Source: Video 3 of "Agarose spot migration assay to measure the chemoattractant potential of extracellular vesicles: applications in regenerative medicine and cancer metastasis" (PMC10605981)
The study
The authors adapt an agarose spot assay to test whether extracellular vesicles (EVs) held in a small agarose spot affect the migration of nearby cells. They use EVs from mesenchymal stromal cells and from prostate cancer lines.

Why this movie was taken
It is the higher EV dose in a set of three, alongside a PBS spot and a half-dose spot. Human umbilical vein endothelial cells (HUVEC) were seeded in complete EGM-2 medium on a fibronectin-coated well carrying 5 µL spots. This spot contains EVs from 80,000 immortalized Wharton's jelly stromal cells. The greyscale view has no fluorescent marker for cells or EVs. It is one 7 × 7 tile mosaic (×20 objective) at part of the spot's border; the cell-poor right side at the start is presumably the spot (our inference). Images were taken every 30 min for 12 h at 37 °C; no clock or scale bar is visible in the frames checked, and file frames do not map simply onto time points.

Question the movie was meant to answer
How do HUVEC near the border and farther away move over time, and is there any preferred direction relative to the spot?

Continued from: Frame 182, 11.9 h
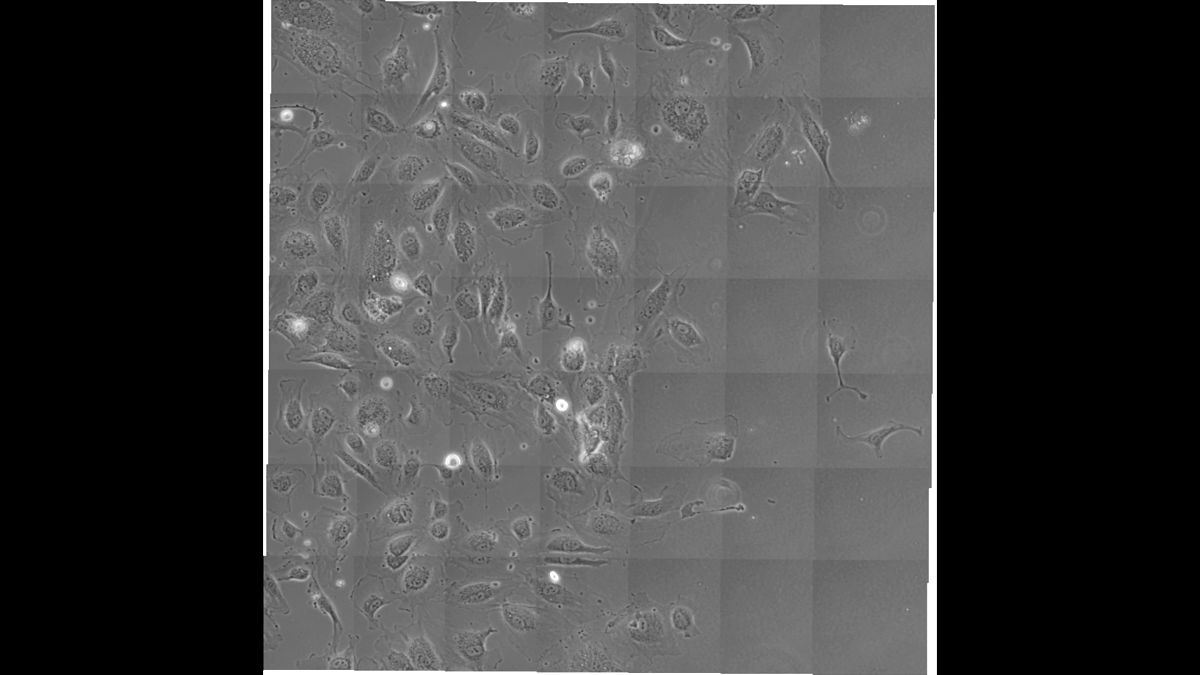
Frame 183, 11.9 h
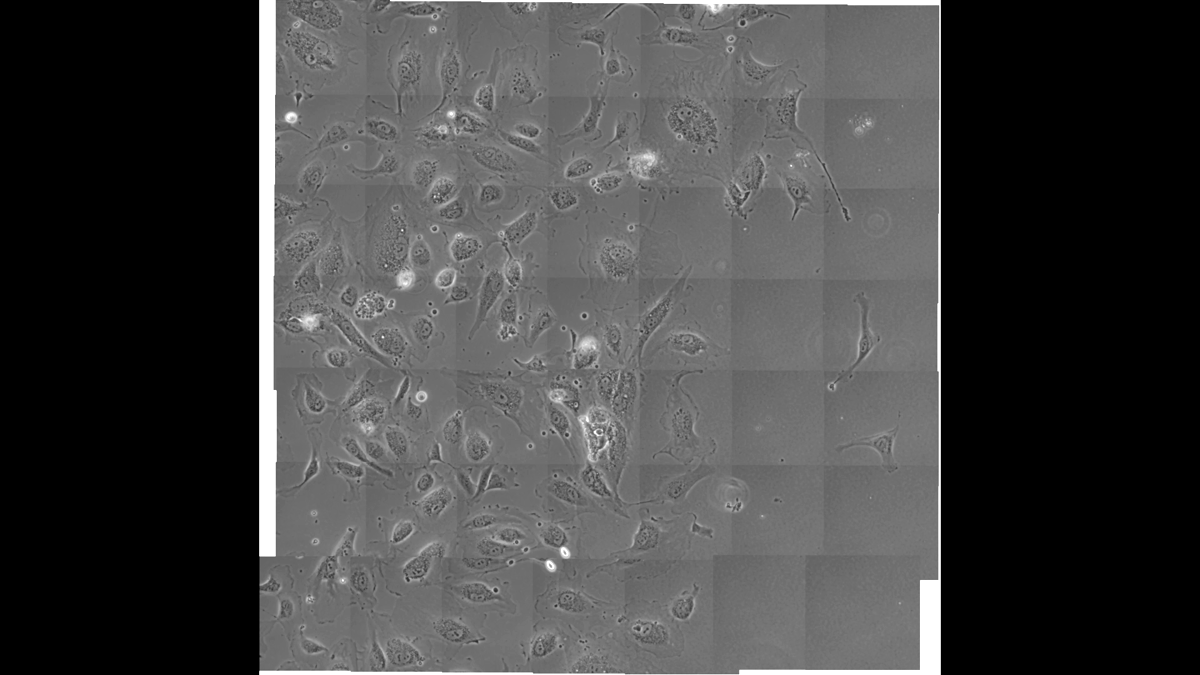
The endothelial cells end with rears and fronts trading places, so some leaders retreat while others gain. Relative to debris, the upper leader's body has gone back toward the group by roughly a body length and broadened there. Its outer fan has shrunk to a narrow tip on a longer, taut strand, as if crowd-side adhesions won. A neighbour from the group moved outward, while the lower fan-shaped cell retreated about a body length toward the crowd. The forked cell gained roughly half a body length and simplified its branched rear into one tail. The isolated cell mainly reshaped.

In the crowd, the large phase-bright cell, which never spread clearly and had turned coarse, has rounded into beaded globules with small satellites, probably apoptotic blebbing. The bright ring is gone and narrow cells lie nearby; re-spreading and detachment both remain possible. The coarse border cell is still bright and folded, while the compact body beside it has dimmed, so injury and overlap both remain possible.

Retreats this large argue against a strong, uniform EV pull on direction, although at the PBS spot cells stayed outside the edge altogether, so an EV effect on entry remains plausible.

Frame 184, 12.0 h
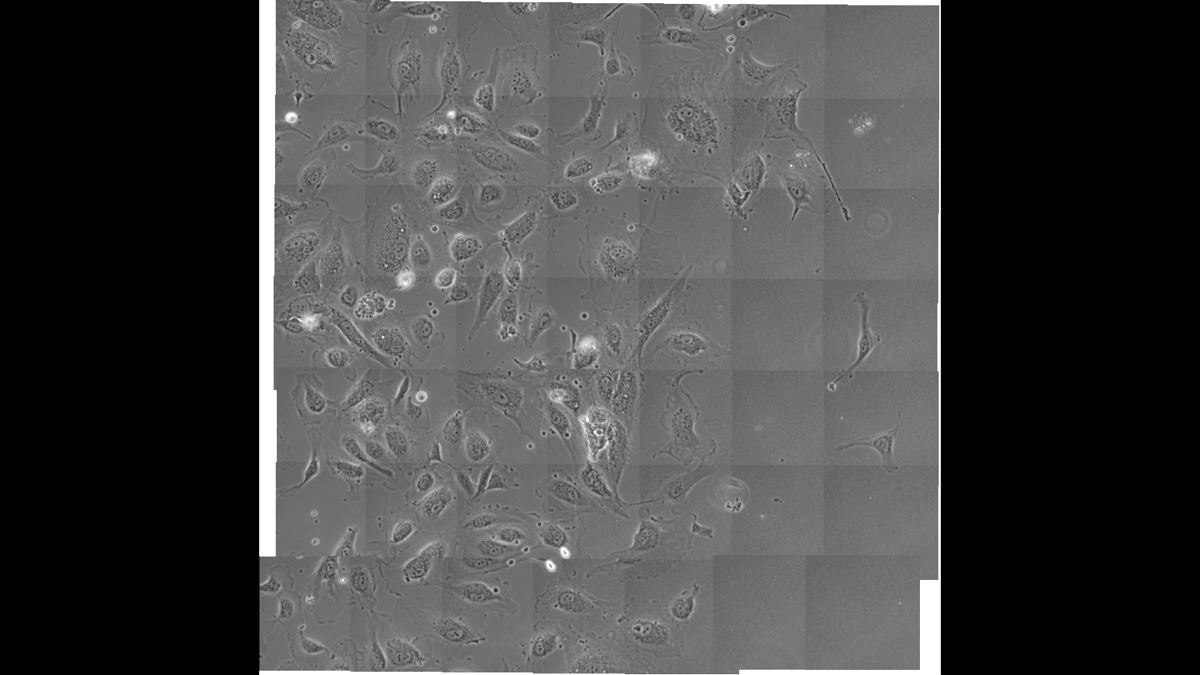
The endothelial cells show no visible change. The upper leader keeps its taut strand, the isolated and forked cells hold the same outlines on the presumed spot, and the fine processes in the crowd match as well. Most tellingly, the beaded, probably apoptotic cell keeps the same globules and satellites, although blebs in dying cells usually swell, retract or detach within minutes. This is therefore most likely the final time point shown again, not cells coming to rest, and it should not count as a pause in migration.

The fate of the beaded cell and the state of the bright, folded border cell remain unresolved. Over the whole movie, several border cells moved well onto the presumed spot by individual, often reversible routes, while cells farther back showed no obvious common heading. At the PBS spot, cells stayed outside the edge, and only a few entered the half-dose spot in a similar time, which suggests that EVs aid entry; single spots cannot exclude differences in gel attachment.

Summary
Endothelial cells crawl by extending actin-driven lamellae, gripping fibronectin and pulling in their rears; here, contact with neighbours probably set much of the heading. Label times are approximate; new images come about every half hour. At 0.0 h most HUVEC were round and unpolarized, packed along the border of the presumed spot. Over 0.5-2.9 h they finished spreading, polarized and probed past the edge with little net travel. By 4.4 h several border cell bodies had crossed it. From 6.8 h single cells broke away, and by 8.4 h several crawled alone on the presumed spot. From 8.6 h leaders split their fronts, dropped tails and changed heading; by 11.0-11.9 h some retreated while the forked cell kept gaining. The farthest cells ended about seven body lengths beyond the starting border. Cells farther back kept reshaping in mixed directions, and bright pairs that became two flat cells suggest that division added to crowding. Repeated images at 10.9 and 12.0 h are not pauses.

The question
Partly answered. Cells near the border showed a net outward bias: almost no cell bodies lay past the starting edge at 0.0 h, roughly five at 4.4 h, nine by 6.8-8.4 h and a dozen at 12.0 h. Their routes were individual, often along the border and reversible, with retreats at 11.0-11.9 h. Cells farther away moved and reshaped without an obvious shared heading, though I did not track them all. Bare surface alone is a poor explanation: at the PBS spot, cells packed along the edge stayed outside in every image examined, well beyond 12 h, and at the half-dose spot only a few had entered by about 12 h. That order suggests EVs aid entry, and PC-3 cells likewise stayed out of agarose spots lacking chemoattractant (PMC5430824). It is one spot per dose, however, so gel attachment could differ, and entry does not show steering up a gradient. Replicate spots and tracked headings would separate these.

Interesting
1. A very broad, granular cell near the upper border, with what look like two nuclei, drifts less than its own granular width, mostly along the border (2.9-12.0 h), while smaller neighbours move out. It could be polyploid or senescent, and a poor leader. I am confident it lags, but unsure of its state. Test with senescence-associated β-galactosidase, DNA staining and speed plotted against spread area.

2. Retracting cells leave pieces behind: a beaded strand in the crowd between 5.2 and 6.8 h, a scrap from the lower fan-shaped cell at 10.5 h, and a small piece without a visible nucleus on the presumed spot at 12.0 h. Strongly anchored membrane may tear off, perhaps leaving material that followers sense. Moderately sure for the first two, less for the third. Test with membrane and nuclear dyes, faster imaging and myosin inhibition.

3. The large phase-bright cell stays poorly spread from 0.0 h, turns coarse and ends as beaded globules, probably apoptotic (11.9 h), while a border cell stays bright and folded from 10.5 h. Poor attachment could explain the first better than a late EV effect; crowding, overlap or imaging stress could explain the second. Test with annexin V and caspase reporters across all three spots and non-imaged wells.

